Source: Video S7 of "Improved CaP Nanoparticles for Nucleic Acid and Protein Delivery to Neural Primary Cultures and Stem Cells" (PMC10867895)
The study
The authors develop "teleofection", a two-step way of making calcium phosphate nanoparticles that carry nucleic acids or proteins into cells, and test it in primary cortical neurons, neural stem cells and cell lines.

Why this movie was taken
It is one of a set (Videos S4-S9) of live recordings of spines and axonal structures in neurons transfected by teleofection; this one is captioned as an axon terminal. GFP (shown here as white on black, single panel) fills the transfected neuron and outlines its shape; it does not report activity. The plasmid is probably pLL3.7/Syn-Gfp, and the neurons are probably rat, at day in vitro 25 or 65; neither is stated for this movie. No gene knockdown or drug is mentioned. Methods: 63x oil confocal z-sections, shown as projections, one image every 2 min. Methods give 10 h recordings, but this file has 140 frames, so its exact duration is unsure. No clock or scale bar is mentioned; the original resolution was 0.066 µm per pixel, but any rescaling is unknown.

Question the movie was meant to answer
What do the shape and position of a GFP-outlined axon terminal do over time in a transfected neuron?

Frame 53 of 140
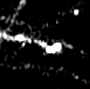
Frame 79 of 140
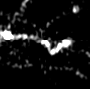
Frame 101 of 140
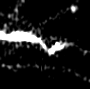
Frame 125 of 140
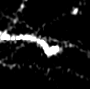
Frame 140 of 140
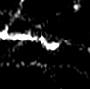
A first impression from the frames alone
The shaft slowly widens to about twice its usual width, then slims abruptly, without a matching gain in the ending. Frames: the shaft is ordinary at 92, bulges by 96 while tapering to a thread at the link, is a thick trunk at 100-104, and is slim again by 108. The faint neighbours do not brighten or dim to match, so a global signal change is unlikely. The link thickens as the trunk slims, but the ending stays small to moderate afterwards, so simple delivery into the ending does not account for the lost area. Inference: the volume may have gone back along the axon, flattened out of the projection, or reflected reversible swelling rather than transported cargo. Actin-rich waves (best known in young neurons, PMC4805541) and activity-related axon swelling (PMC6131297) are known candidates, but neither is shown here.

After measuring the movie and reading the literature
Axon shaft briefly fattens, then slims within minutes
In one recording, a thin stretch of nerve fibre near its ending once grew to about twice its usual displayed width over about ten frames (roughly 20 minutes if frames are 2 minutes apart) and then slimmed mostly within one frame; the cause was not tested.

What could not be tested comes first. There is no marker for organelles, actin or calcium and no raw z-stack, and two planned tests, an area budget between shaft and ending and a check for spliced frames, failed with a script error. The cause is therefore open.

What is seen: one event, in one axon. The shaft's usual displayed width is 5.3 px. From frame 95 it widens unevenly to about 10 px at 100-104, then falls from 8.6 to 5.4 px between 105 and 106. If frames are 2 min apart, that is about 20 min, ending mostly within one interval. Summed display signal rises from about 250 to 405-459 and returns. Neighbouring structures mostly stay near baseline, so a change across the whole field is unlikely. 

Several measurements limit this. The display is clipped, so brighter and thicker cannot be told apart. The widening is lopsided: the upper edge moves four pixels, the lower about one and a half, near its normal scatter, and haze rises on the upper side. A fold or second process over the shaft is therefore a serious rival. Brief widenings at frames 63 and 72 come close in size.

The first reader was right that the ending does not gain what the shaft loses. Link plus ending goes from about 229 units during the event to about 288 in frames 107-112, about a third of the loss, but single frames scatter by 46 (averages of a check values), and it shows no clear loss beforehand.

The paper's other axon movies give limited help. None of the two opened has so long a widening. One, of en passant boutons (file 009), has swellings of similar width that change place in a single frame, with two long-stretch episodes of 4-5 frames. Several swellings there shift in the same frame, which could reflect a gap in that file. The other, file 010, has none.

My best guess, about even odds, is a transient varicosity: cytoplasm, perhaps with an organelle or vesicle cluster, that gathered and dispersed. Reversible swelling without cargo, an actin wave and a projection effect are not excluded.

The source paper neither describes nor plots the event in what I read; the panel for this experiment, S6E, is only a placeholder. The nearest paper opened, PMC3693093, already documents transient thickenings, volume changes, merging and splitting in GFP-filled axons. What remains is finer timing of one elongated thickening: a clear event, but an ordinary one.

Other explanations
Projection or display effect (fold, rotation, second process over the shaft, local focus, clipping turning a modest brightening into width): about 25%. For: lopsided widening, haze rising on that side, clipped display, width near the optical limit. Against: neighbours mostly flat, effect at all thresholds. Raw z-stacks needed; untested.
Reversible local swelling without cargo (osmotic, mechanical, activity, relaxed ring tension): about 14%. For: stays in place, quick recovery; rapid, partly reversible varicosities follow mechanical stress. Against: no stimulus mentioned; activity-related shaft widening is quoted as up to 6%, far below doubling. Untested.
Actin wave: about 4%. For: waves widen neurites. Against: described before single-axon formation, with gradual decay behind a travelling front; no steady travel here. Untested: no actin marker.
Whole-field change or spliced/reordered frames: about 4%. For: frame 106 is among the larger state changes in the movie (13.2, median 9.4; larger ones at 83, 6, 66-69). Against: neighbours and registration steady; the largest changes in this movie and in file 009 are not on the same frames, though a shared time base is not established. Phase test failed.
Something else: about 3%.

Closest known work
Nearest, opened in passages: PMC3693093, time-lapse of GFP-filled GABAergic axons; boutons, meaning any shaft thickening, appear, vanish, reappear, merge and split, with large volume changes. Same: transient thickening of a GFP-filled axon. Differs: 30-min sampling, slices, interneurons. Left as new: only finer timing (2-min frames) of one elongated thickening with an abrupt end.
PMC7886671 (opened, passages): review of rapid, partly reversible varicosities after mechanical stress; quotes activity-related bouton growth up to 20%, shaft widening up to 6%. Differs: known stimulus.
PMC6131297 (opened, first part): axon diameter fluctuates with organelles and activity.
PMC4805541 (opened, passages): actin waves widen young neurites. Differs: before one axon forms, travelling.
PMC7563147 (opened, passages): actomyosin tension and axon diameter; cites Wang et al. 2020, not opened.
PMC7105375, PMC3512030: search abstracts only; actomyosin skeleton and axon diameter; transient cortical GABAergic boutons with vesicles mobile over tens of minutes.

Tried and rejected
Rejected: global brightness or focus change (neighbours mostly flat); jitter (real but shared); duplicate frames (none); threshold dependence (none); steady travel as a wave (none); whole-movie trade-off of shaft and ending (r -0.04); repeat in file 010 (none).
Not run: area budget and jitter-phase splice test (script error). My first version gave the steep neurite's high frame as 98; it is 99, and I understated how lopsided the widening is.

